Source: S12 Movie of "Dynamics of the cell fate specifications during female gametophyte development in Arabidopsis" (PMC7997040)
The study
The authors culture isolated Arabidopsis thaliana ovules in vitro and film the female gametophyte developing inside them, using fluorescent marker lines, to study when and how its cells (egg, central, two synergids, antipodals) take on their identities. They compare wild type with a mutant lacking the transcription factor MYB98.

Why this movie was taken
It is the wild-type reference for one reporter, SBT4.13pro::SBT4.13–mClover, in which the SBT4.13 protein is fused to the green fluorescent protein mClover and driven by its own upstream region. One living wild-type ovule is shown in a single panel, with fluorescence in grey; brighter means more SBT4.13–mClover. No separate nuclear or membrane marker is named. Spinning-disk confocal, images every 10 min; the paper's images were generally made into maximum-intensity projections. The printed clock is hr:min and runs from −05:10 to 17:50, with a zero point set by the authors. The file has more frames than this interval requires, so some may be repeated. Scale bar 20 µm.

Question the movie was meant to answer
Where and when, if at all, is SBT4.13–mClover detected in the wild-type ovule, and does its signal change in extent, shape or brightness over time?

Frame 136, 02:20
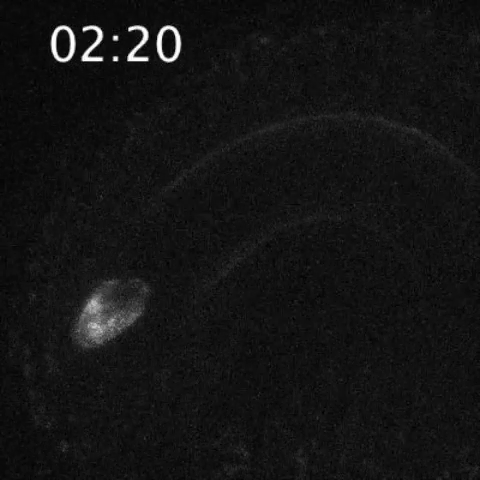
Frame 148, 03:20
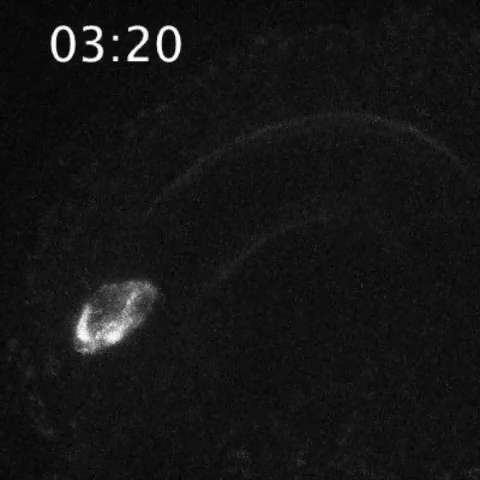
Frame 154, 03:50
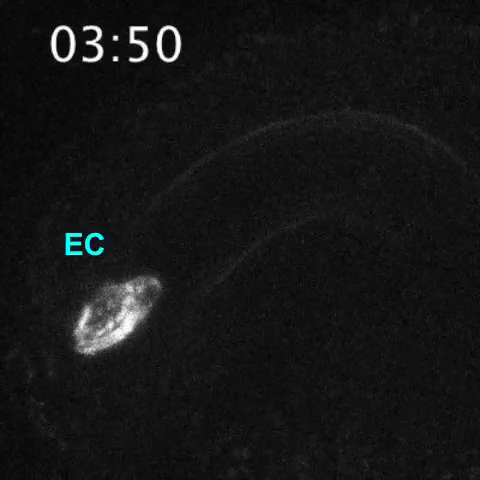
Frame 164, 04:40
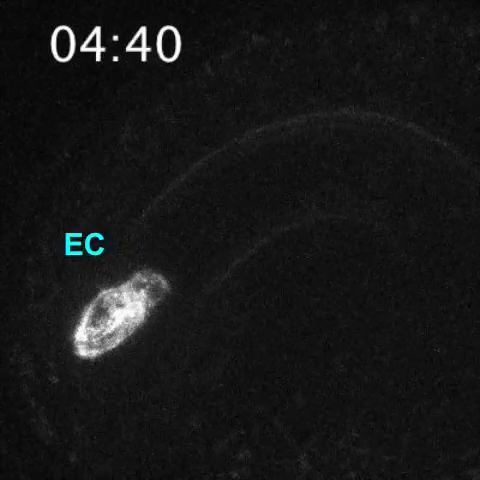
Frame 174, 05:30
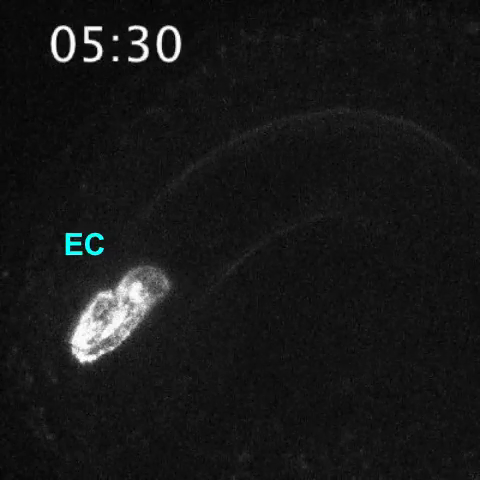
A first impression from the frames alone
The egg cell's SBT4.13 distribution changes from micropylar-biased to a chalazal cap hours after the reporter switches on. Seen: at 02:00-02:40 the brightest label is micropylar and the inner end is dim. At 04:40-05:30 the new dome is still the dimmer part. The dome then fills (06:00-07:20). From about 12:20 a chalazal cap over a dim compartment is a lasting feature, and it is as bright as or brighter than the micropylar half by 13:40-17:50. Known: mature Arabidopsis egg cells have a chalazal nucleus and a micropylar vacuole. Inference: the cell-specific gene switches on before the cytoplasm reaches its mature layout, so fate onset and structural polarization would be separate steps about half a day apart. Saturation at about 06:30-10:30 hides the exact crossover, and loss of label in the micropylar half contributes to the late ratio.

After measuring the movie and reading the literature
Egg cell label evens out during elongation
In one young Arabidopsis egg cell, a labelled protein is first brighter at the outer end and becomes about equally bright at both ends over roughly six hours while the cell bulges inwards, probably because cytoplasm fills the new bulge.

What this movie cannot show comes first. It follows one egg cell with one secreted-protease reporter, as a projection, without a nuclear, vacuolar or free cytosolic marker. Cause is therefore untested, and every statement about SBT4.13 rests on 1 of 1 wild-type eggs.

In that egg the distribution does change. Early on the inner, chalazal end is dimmer: cap/micropylar ratio 0.36 at 02:20, or 0.56 with a stricter mask. From 13:40, when nothing is clipped, it is 0.95-1.18. The cell lengthens from about 17 to 26 um between 02:30 and 08:30, and the ratio approaches 1 by 08:00. Clipping begins at 03:00 and pulls ratios towards 1, so the pace in between is uncertain; with the strict mask the rise before heavy clipping is only 0.56 to 0.66. The late cap is real relative to the dim middle (1.4-1.9 after 13:00), but barely brighter than the micropylar part. Both halves fade equally from 13:30 (76 to 46, 78 to 47), so micropylar loss does not make the late ratio. "Evened out, with a dim middle" is safer than "reversed".

The likeliest reason is that cytoplasm fills the growing bulge while a vacuole comes to lie behind it. Mitochondria in one S4 egg also go from micropylar (0.62) to chalazal (1.67-1.92) during elongation, though they begin unbiased (1.11-1.32). Two of two CDR1-LIKE eggs are already capped when first seen, so they give no early phase and show that order depends on the marker.

Is polarity absent when the gene comes on? The evidence is split. A dark spot at 0.75-0.89 of cell length at 00:50-01:50 could be the nucleus, and Fig 2A shows the egg nucleus chalazal at 1:25-5:15. But in S7 the nucleus looks near the middle of the first egg signal at 02:50-04:00 and chalazal only by about 05:20-07:00. The first reader's idea that onset precedes the mature layout thus remains possible; the half-day delay is not supported.

The source paper says that SBT4.13 precedes elongation and that egg vacuoles lie micropylarly. Fig 7C stops at 8:10, Fig 3A pictures the mitochondrial change unmeasured, and S6 Fig, the myb98 series, cannot separate egg from synergid label. PMC10095797 reports vacuoles excluding mitochondria in mature eggs. What is left as new is a modest, unreplicated axis measurement during egg elongation.

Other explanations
1. First reader's reading, marker onset before mature layout: the order holds in 2 of 2 eggs that show an early phase (SBT4.13, mitochondria), and S7's initially central nucleus supports it; the 'half a day' gap is not supported, since ratios approach 1 by about 8 h although clipping blurs timing; in 2 of 2 CDR1-LIKE eggs the marker appears after polarization, so the order is marker-dependent. 0.2 for the separate-steps reading with half-day delay. 2. Projection thickness: a deeper dome gives more summed or brighter signal. Explains a late ratio of 1.0-1.2; less able to explain the dim middle or mitochondrial masses. Untested without 3D. 0.1 as main cause, probable contributor. 3. Local protein loss or pH quenching: unclipped halves fade in parallel. 0.03. 4. Rotation: judged by eye only; the cell axis and ovule outline look stable, but rotation about the long axis is untested. 0.05.

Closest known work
Nearest opened: PMC7997040, the source: same movie; gives onset before elongation and micropylar egg vacuole; lacks any measure of label along the axis, which is what is left as new. PMC10095797 (passages opened): mature egg mitochondria lie outside a vacuole-filled centre and vacuoles may displace mitochondria; same kind, but mature egg and zygote, not the elongating egg. PMC3778002 (passages opened): FG5 regulators, no egg cytoplasm time course in those passages. PMC10739889 (abstract only): axis intensity profiles in zygotes. PMC7037345 (abstract only): SBT4.13 enters the ER.

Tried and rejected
Strict mask reduces the early bias (0.36 to 0.56 at 02:20) and the pre-clipping rise. Half/half ratio is too coarse and at 00:30-01:00 was 0.90, near even. S4 frames 130, 150, 170, 270 discarded because the mask lost the thin micropylar part; frames 310 and 330, with good masks, give 1.28 and 1.87. S4 mask count found no pixel >=235, but the green looks flat-topped, so clipping is not excluded. Hole detection failed after 02:00. My first report said the change from 0.36 to 0.60 by 03:40 was unclipped; a few percent of micropylar pixels were clipped by then, so that claim is withdrawn. A fixed-mask rerun and a measured S7 nuclear position were not done.

